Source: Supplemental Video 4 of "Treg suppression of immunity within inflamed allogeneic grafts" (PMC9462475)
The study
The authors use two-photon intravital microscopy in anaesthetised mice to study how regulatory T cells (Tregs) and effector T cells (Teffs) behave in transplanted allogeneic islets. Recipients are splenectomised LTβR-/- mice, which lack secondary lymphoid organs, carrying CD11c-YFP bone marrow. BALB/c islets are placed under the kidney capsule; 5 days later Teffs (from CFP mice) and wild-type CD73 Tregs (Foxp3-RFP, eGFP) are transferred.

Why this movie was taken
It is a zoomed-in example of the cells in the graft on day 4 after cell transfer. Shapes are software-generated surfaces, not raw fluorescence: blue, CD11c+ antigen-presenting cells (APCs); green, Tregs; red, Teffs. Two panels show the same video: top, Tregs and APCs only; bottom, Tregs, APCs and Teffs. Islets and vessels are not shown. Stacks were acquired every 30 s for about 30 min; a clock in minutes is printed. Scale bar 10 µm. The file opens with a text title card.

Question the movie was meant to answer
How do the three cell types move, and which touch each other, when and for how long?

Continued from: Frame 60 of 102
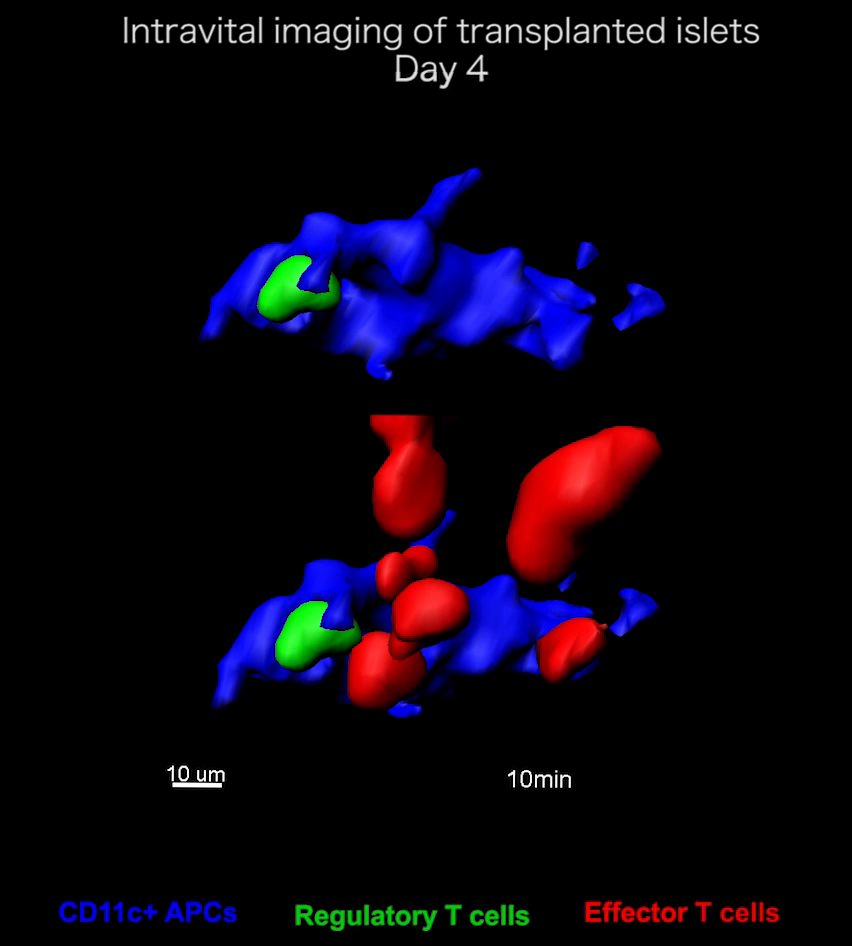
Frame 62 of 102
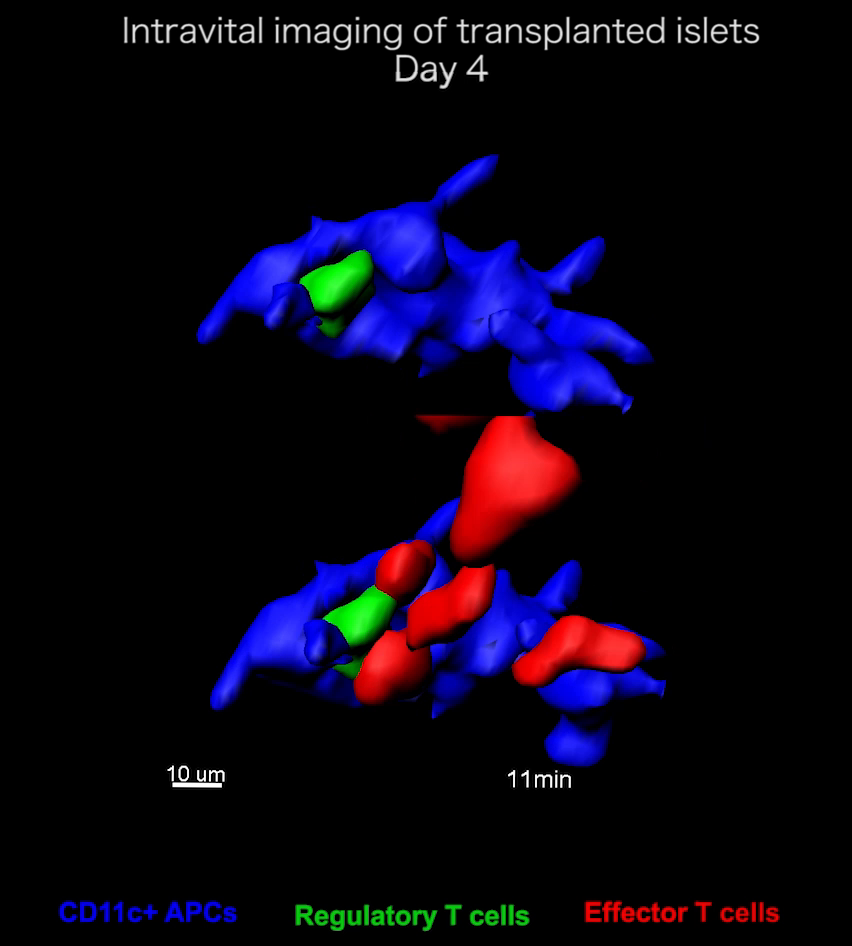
The Treg now crawls along the compact APC's arm instead of parking on it, which brings it between two Teffs. By 11 min its visible centre has moved about 8 µm. The APC process that folded over its front now crosses its opposite end, as if the Treg had slid beneath it. If this is one cell, it has stayed with the same APC for about eight minutes while still moving, which resembles prolonged scanning more than a fixed synapse.

The Treg's advancing tip meets the upper Teff in projection, and its lower part still borders the basal Teff, which shifts only about 1 µm. This strengthens the case for a shared Treg–Teff–APC cluster, and suppression could reach both neighbours, though neither touch is resolved in depth.

The Teff between them and the incoming large surface stretches to over 20 µm, fitting renewed motility. The outer Teff surface lengthens from about 17 to 28 µm over newly visible APC lobes, so merging or a depth shift could contribute.

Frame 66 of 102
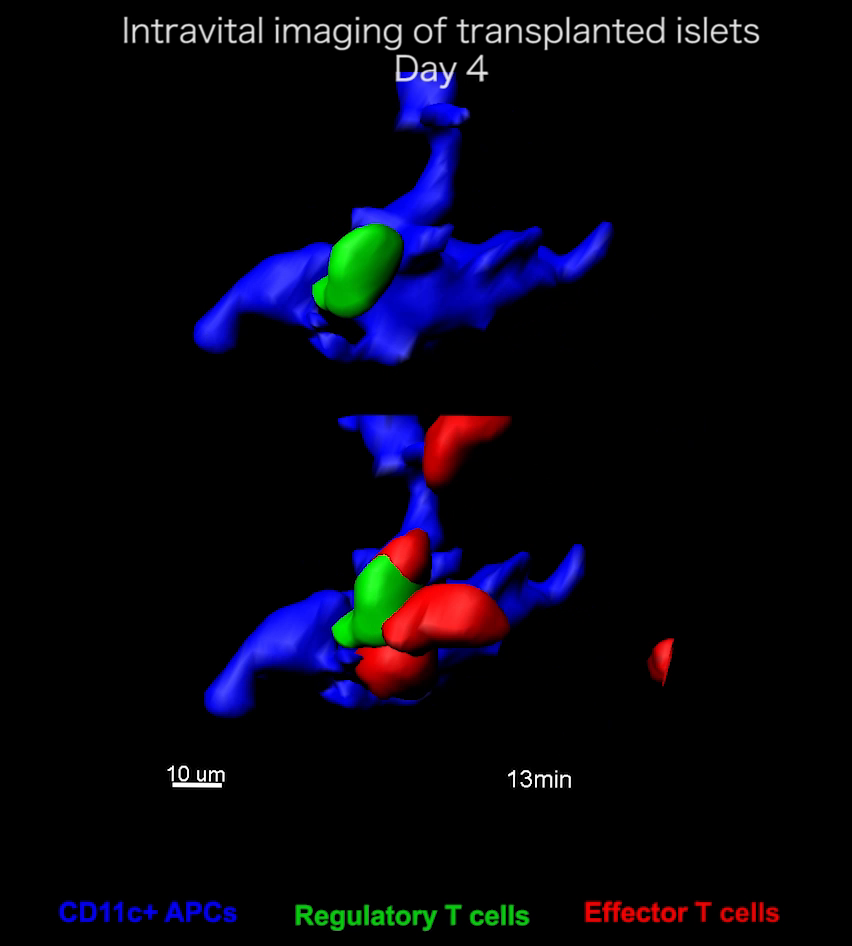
The Treg keeps crawling along the compact APC's arm and is now bordered by three Teffs, so the candidate Treg-Teff-APC cluster persists and grows. Its centre advances about 6 µm in two minutes and it shows a small trailing lobe. The APC process that crossed it is gone from its surface, so much more of the cell is exposed, while its end-to-end length hardly changes, at about 20 µm. If this is one cell, it has stayed with this APC for about ten minutes without anchoring.

The basal Teff hardly moves beneath the Treg, and the upper Teff stays at its advancing tip. At 12 min a Teff surface about 30 µm wide spread over the Treg, probably merged cells. By 13 min a 25 µm Teff lies against the Treg's flank, suggesting sustained proximity rather than a passing crossing, although depth is unresolved.

The outer Teff moves outward at about 11 µm/min until the volume's edge cuts it off, so Teffs farther from the Treg remain mobile. Outer APC lobes vanish too, so loss of its substrate or a depth shift may contribute.

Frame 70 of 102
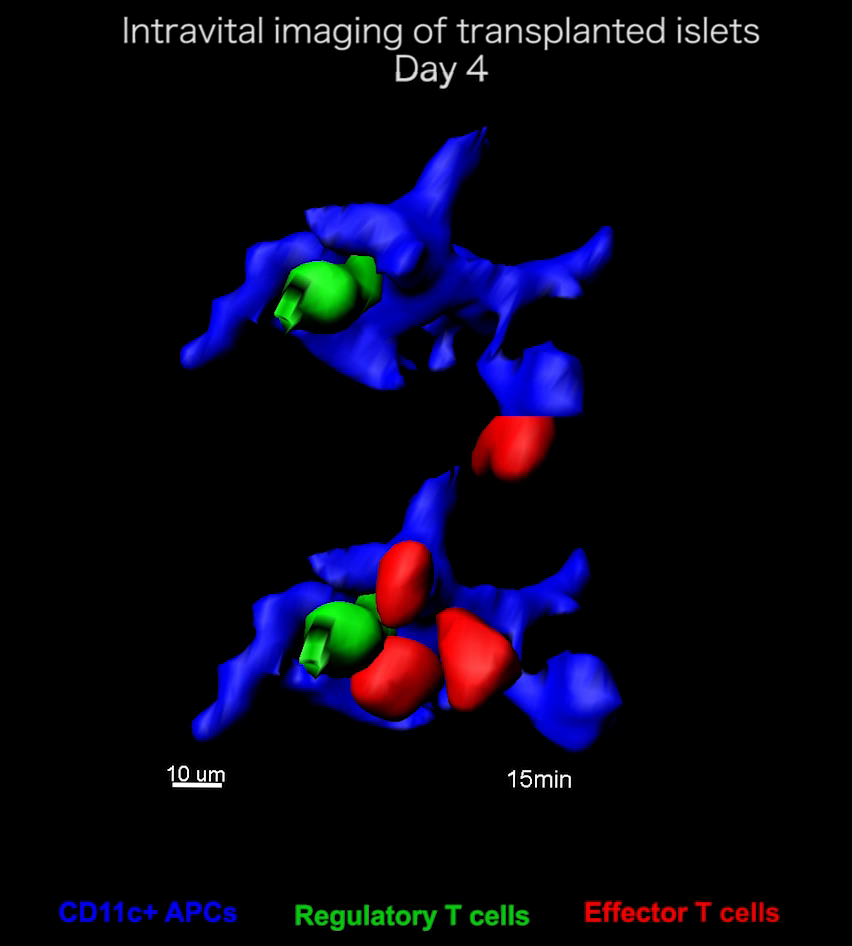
The Treg reverses course without leaving the compact APC. At 14 min it stretches to about 26 µm and pinches into lobes, and by 15 min most of its body has rounded up toward the APC's far limb, its centre shifting about 7 µm, some 5 µm of it relative to the APCs. It has a new finger-like projection on that side and a smaller lobe left near the upper Teff. What I called a trailing lobe at 13 min was therefore probably the start of a new front. Switching polarity fits a T cell re-scanning the same partner; two closely apposed Tregs could look similar. If it is one cell, the association is now about 12 minutes.

The Teff at its flank does not follow. It moves off at roughly 5 µm/min, opening a gap of about 11 µm while still overlying the APC network, so that proximity lasted only about 2–3 minutes. The basal Teff stays put and still borders the Treg, making it the steadiest neighbour. The upper Teff overlaps the Treg's rear lobe, with depth unresolved.

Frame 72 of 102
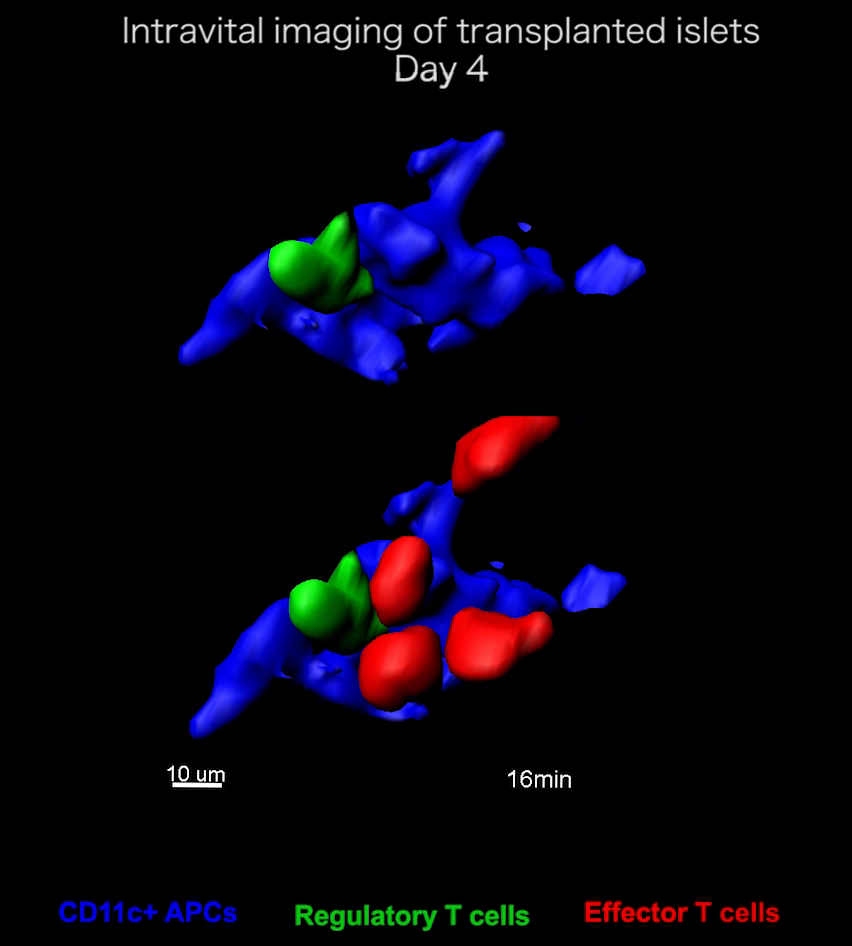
The Treg stays on the compact APC but keeps changing how it probes, bringing the association to about 13 minutes if it is one cell. By 16 min the finger it had extended is gone. In its place are a rounded lobe, shifted about 5–6 µm away from the basal Teff, and a pointed projection roughly 10 µm long beside the upper Teff. The finger was therefore a short-lived probe rather than a committed new front. Such remodelling fits an actin-driven search over the APC's surface.

The upper and basal Teffs shift only about 1–2 µm and still border the Treg in projection, so the candidate shared cluster persists, though depth remains unresolved. In contrast, the Teff that left the Treg's flank stretches to about 21 µm and shifts another 5 µm away. A more distant Teff meets the upper APC process again: its end touched that process in projection at 13–14 min and lay about 3 µm off at 15 min. This fits repeated scanning of one process.

The outer APC lobe vanishes and a side process fragments within a minute, more likely through surface thresholding or a depth shift than cell departure.

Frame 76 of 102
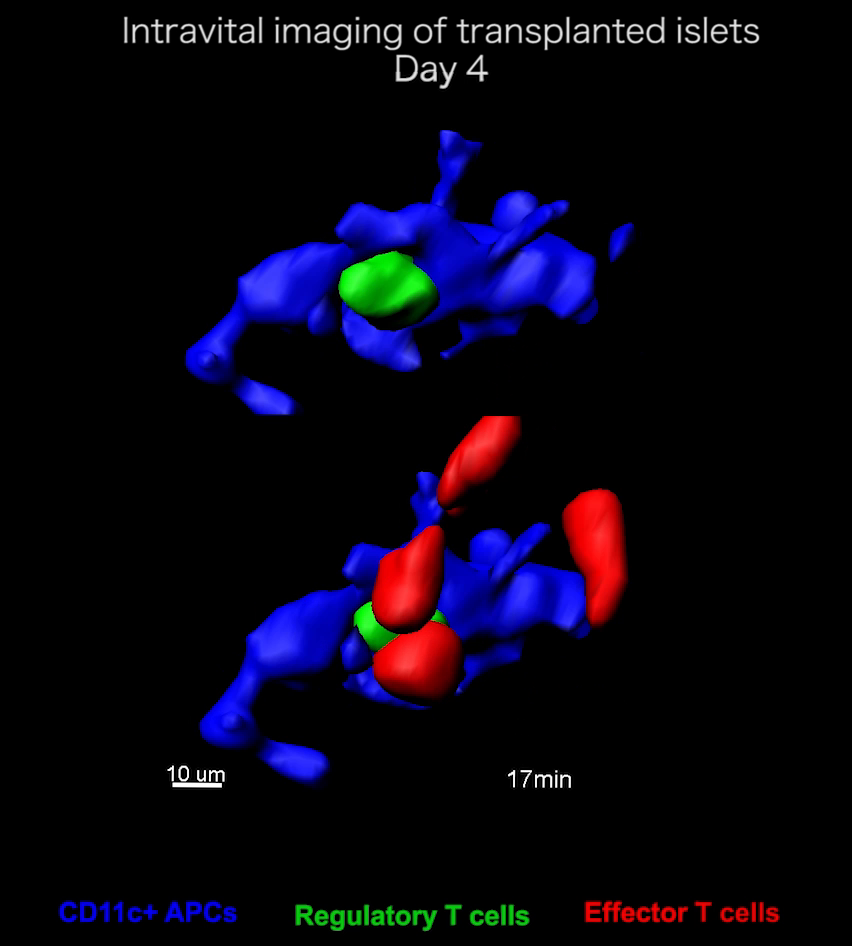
The Treg turns back toward the Teffs and withdraws its projections, so its retreat since 15 min was an excursion rather than a departure. By 17 min its lobes have merged into one oval about 20 µm long, and its centre has moved roughly 13 µm along the APC surface, partly through that reshaping. Retraction followed by rapid displacement fits repolarised crawling over the same APC network. If it is one cell, the association is now about 14 minutes.

The upper and basal Teffs now meet each other over the Treg in projection, with APC surface behind it. Each shifts only a few micrometres, so the Treg has mostly moved to them. This is the tightest candidate cluster yet, well placed for suppression, though apposition in depth is unproven.

The Teff that left the Treg's flank crawls on to the outer APC edge at about 17 µm/min. Midway it is a thin, stretched shape nearly 30 µm long lying between its two positions, which supports a single fast-moving cell. The distant Teff stays at the upper APC process, supporting continued scanning there.

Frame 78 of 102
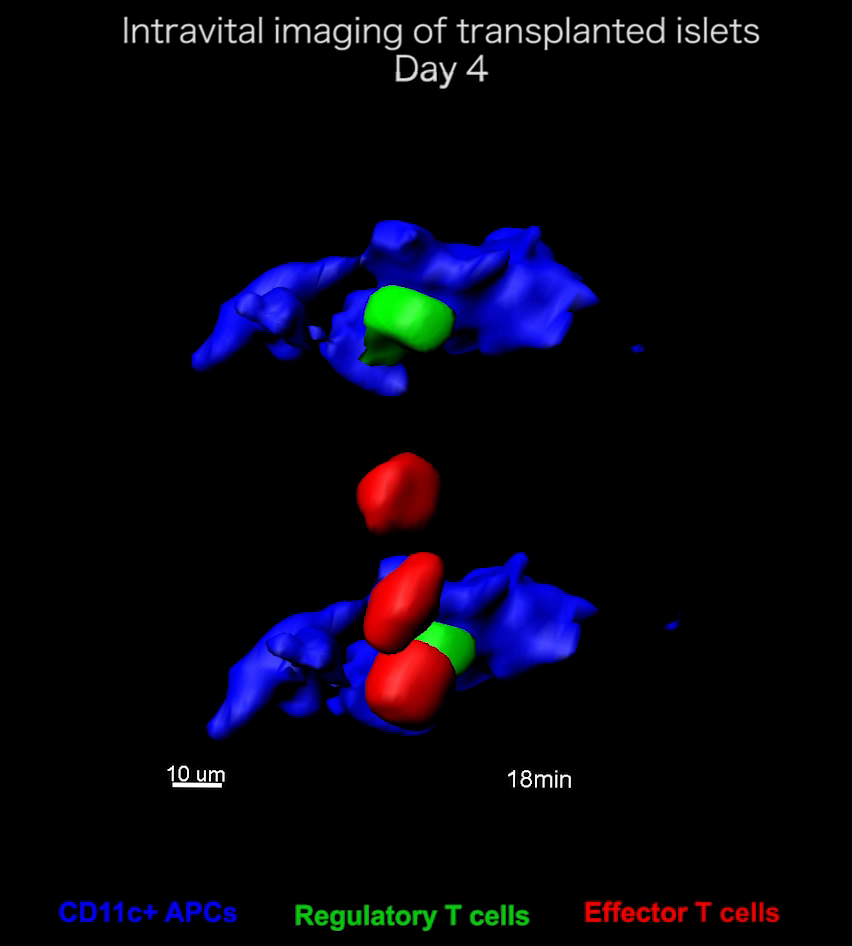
The Treg shifts its position between the two steadiest Teffs while staying on the same APC network, extending the association to about 15 minutes if it is one cell. Its main body moves about 8 µm, but nearby APC surfaces move roughly 4–5 µm, mostly across that path, so part of this is shared tissue motion. Relative to the APCs and the Teff pair, the Treg slides about 7 µm away from the compact APC, toward the branched mass. A new shadowed lobe reaches toward the lower APC limb, which fits continued probing in depth, though a briefly exposed rear is also possible.

The basal and upper Teffs shift 4–5 µm along with the APCs and still meet over the Treg in projection. Moving with their substrate strengthens the case for arrest, and the candidate cluster persists, depth unresolved.

The outer Teff vanishes. A rounded Teff, perhaps the distant one, lies clear of APCs, but the upper APC process has vanished too. A depth or threshold change could explain these losses, so the scan's end is not established.

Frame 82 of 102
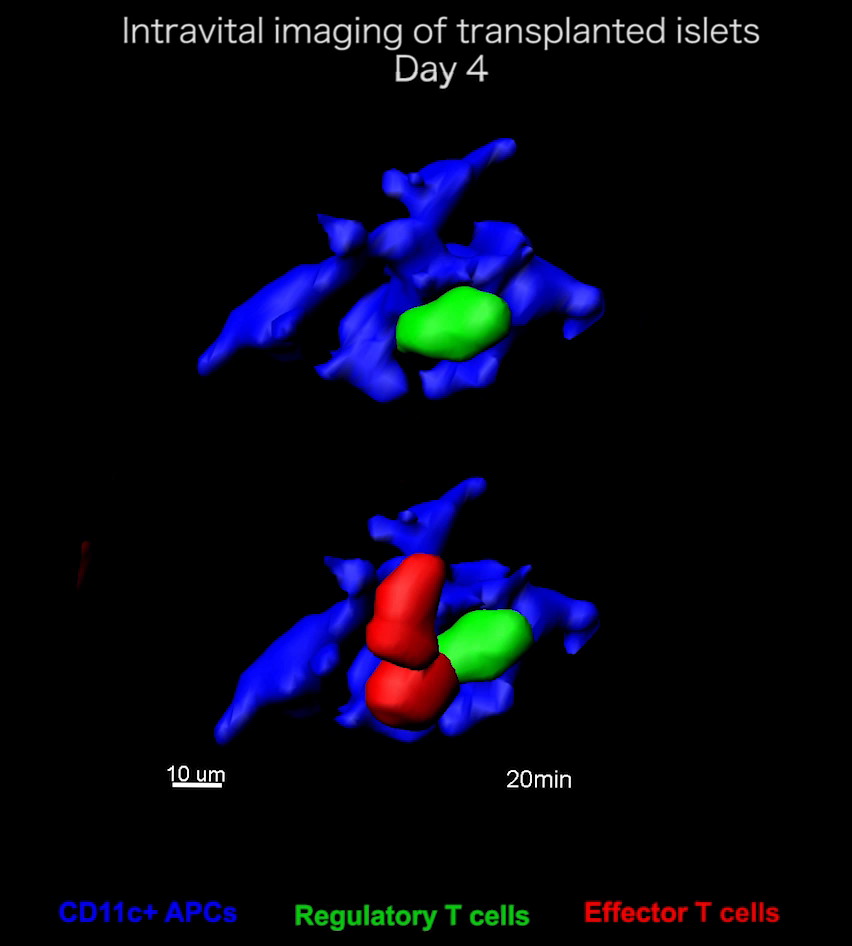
The Treg changes APC partner: it crawls out from beneath the steadiest Teff pair onto the branched APC mass, without losing touch with the Teffs in projection. Its centre moves about 7–8 µm by 19 min, then only 2–3 µm by 20 min, while its body extends to over 20 µm. The nearby APCs barely shift, so this is real migration over them. By 19 min a gap of about 12 µm separates it from the compact APC it first met, so that contact has ended in projection, unless the two APC surfaces are one cell joined out of view. It has now been with the wider network for about 17 minutes. The shadowed lobe left behind is gone by 19 min, so it was more likely a withdrawing rear than the new probe I proposed.

The basal Teff shifts only about 1 µm, while the upper Teff turns and lengthens almost in place. Both still border the Treg's rear, so the cluster persists more loosely, depth unresolved.

The rounded Teff moves outward at 10 µm/min or more and leaves the displayed field. The upper APC process reappears by 20 min without it, suggesting that its scan has ended, if this was the same Teff.

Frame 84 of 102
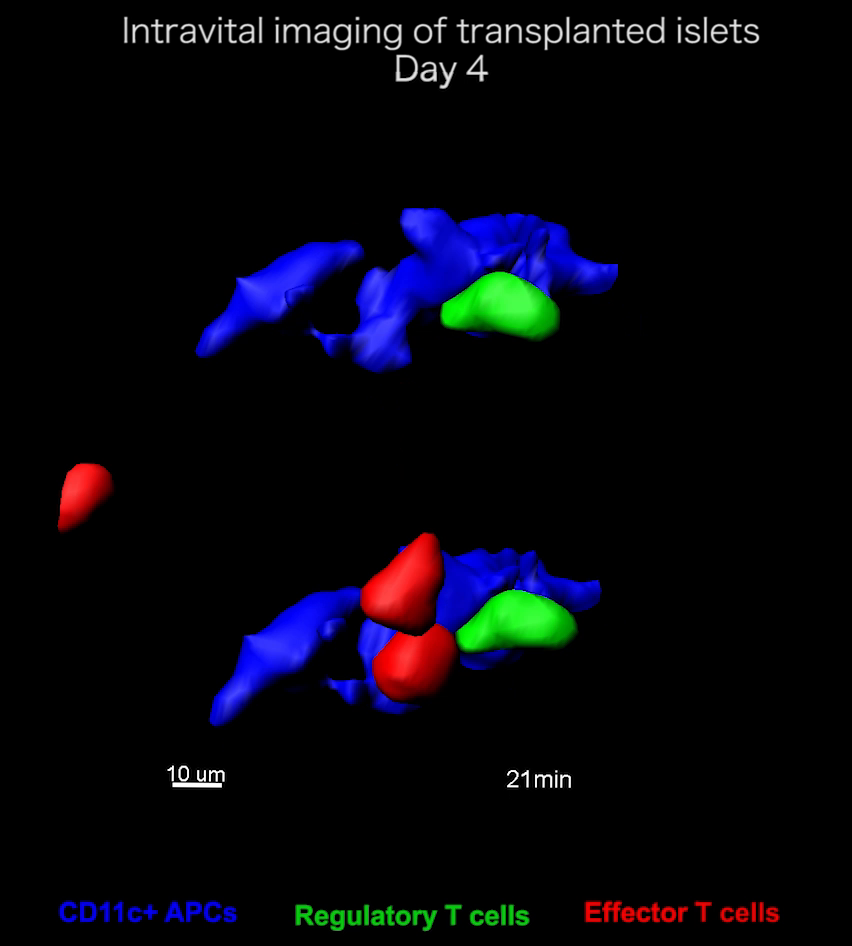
The Treg draws out of the Teff pair while still crawling over the branched APC mass, so the candidate shared cluster is coming apart from the Treg's side. Its centre shifts about 10 µm between 20 and 21 min. Nearby APCs shift roughly 4–5 µm in a different direction, which leaves about 8–10 µm of real migration over them. Its narrow end still just meets the basal Teff in projection, while its broad end points away. That shape fits a moving cell with its uropod trailing by the Teffs. If it is one cell, its association with the network is about 18 minutes, but it is now nearly 20 µm from the compact APC where this began.

The upper and basal Teffs shift about 5–6 µm, mostly along with the APCs, and stay together, consistent with continued arrest. A gap of several micrometres now separates the upper Teff from the Treg, so the Treg's departure has not released the pair.

An outlying Teff emerges from the volume's edge beyond the compact APC, still about 40 µm from the nearest APC. It lies over 60 µm from where the rounded Teff was lost two minutes ago, so it is probably another cell. The upper APC process vanishes again, so it remains unreliable evidence of APC behaviour.

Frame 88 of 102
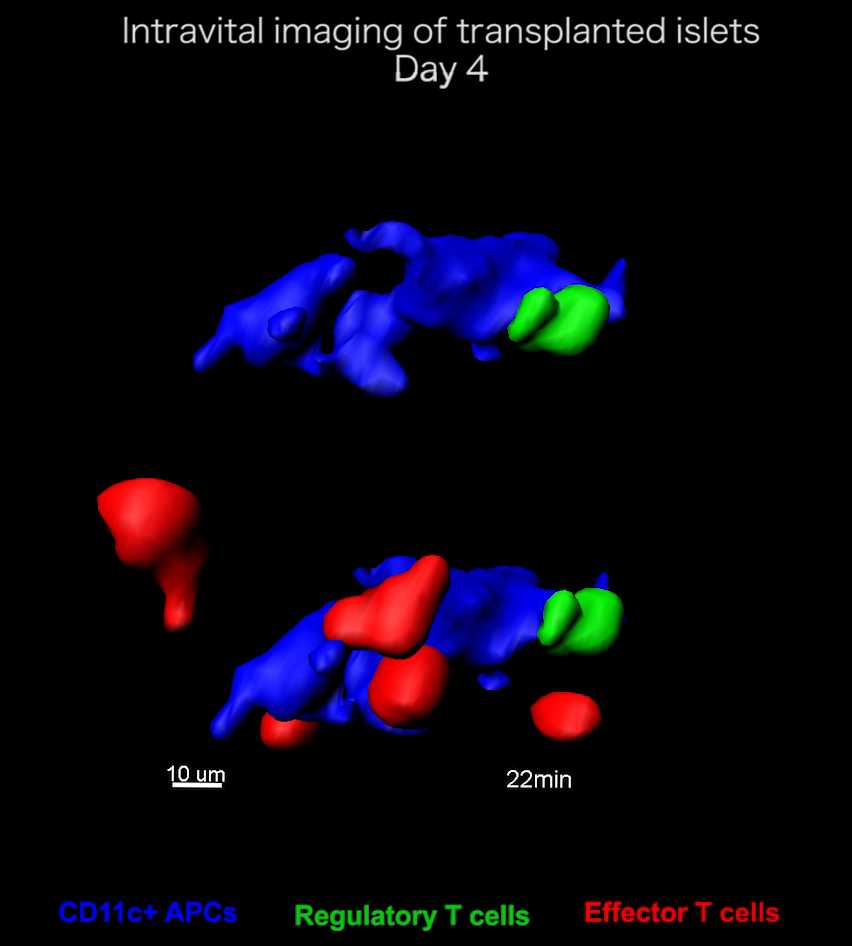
The Treg has separated from the steadiest Teff pair without leaving the APC network, ending its visible contact with them. It moves about 9 µm, then slows to about 3 µm over the next step. The APCs shift only 2–4 µm, mostly across its path, so this is real crawling. By 22 min about 18 µm separates it from the basal Teff and about 33 µm from the compact APC, but it still overlaps the branched mass's far end, for a network association of about 19 minutes if it is one cell. A smaller lobe on its Teff-facing side could be a trailing uropod, though a second Treg cannot be excluded.

The Teff pair stays together. The basal Teff shifts about 5 µm, much as the nearby APCs do, so it still looks held. The upper one stretches to over 25 µm, reaching over the elongated APC opposite the Treg, probably renewed scanning. This does not show release from suppression.

The outlying Teff surface comes inward from the volume's edge, to about 13 µm from the nearest APC, which fits a cell arriving at the network, although its size suggests merged cells. Two more Teffs appear, one about 8 µm from the Treg, but a shift in imaged depth could expose them.

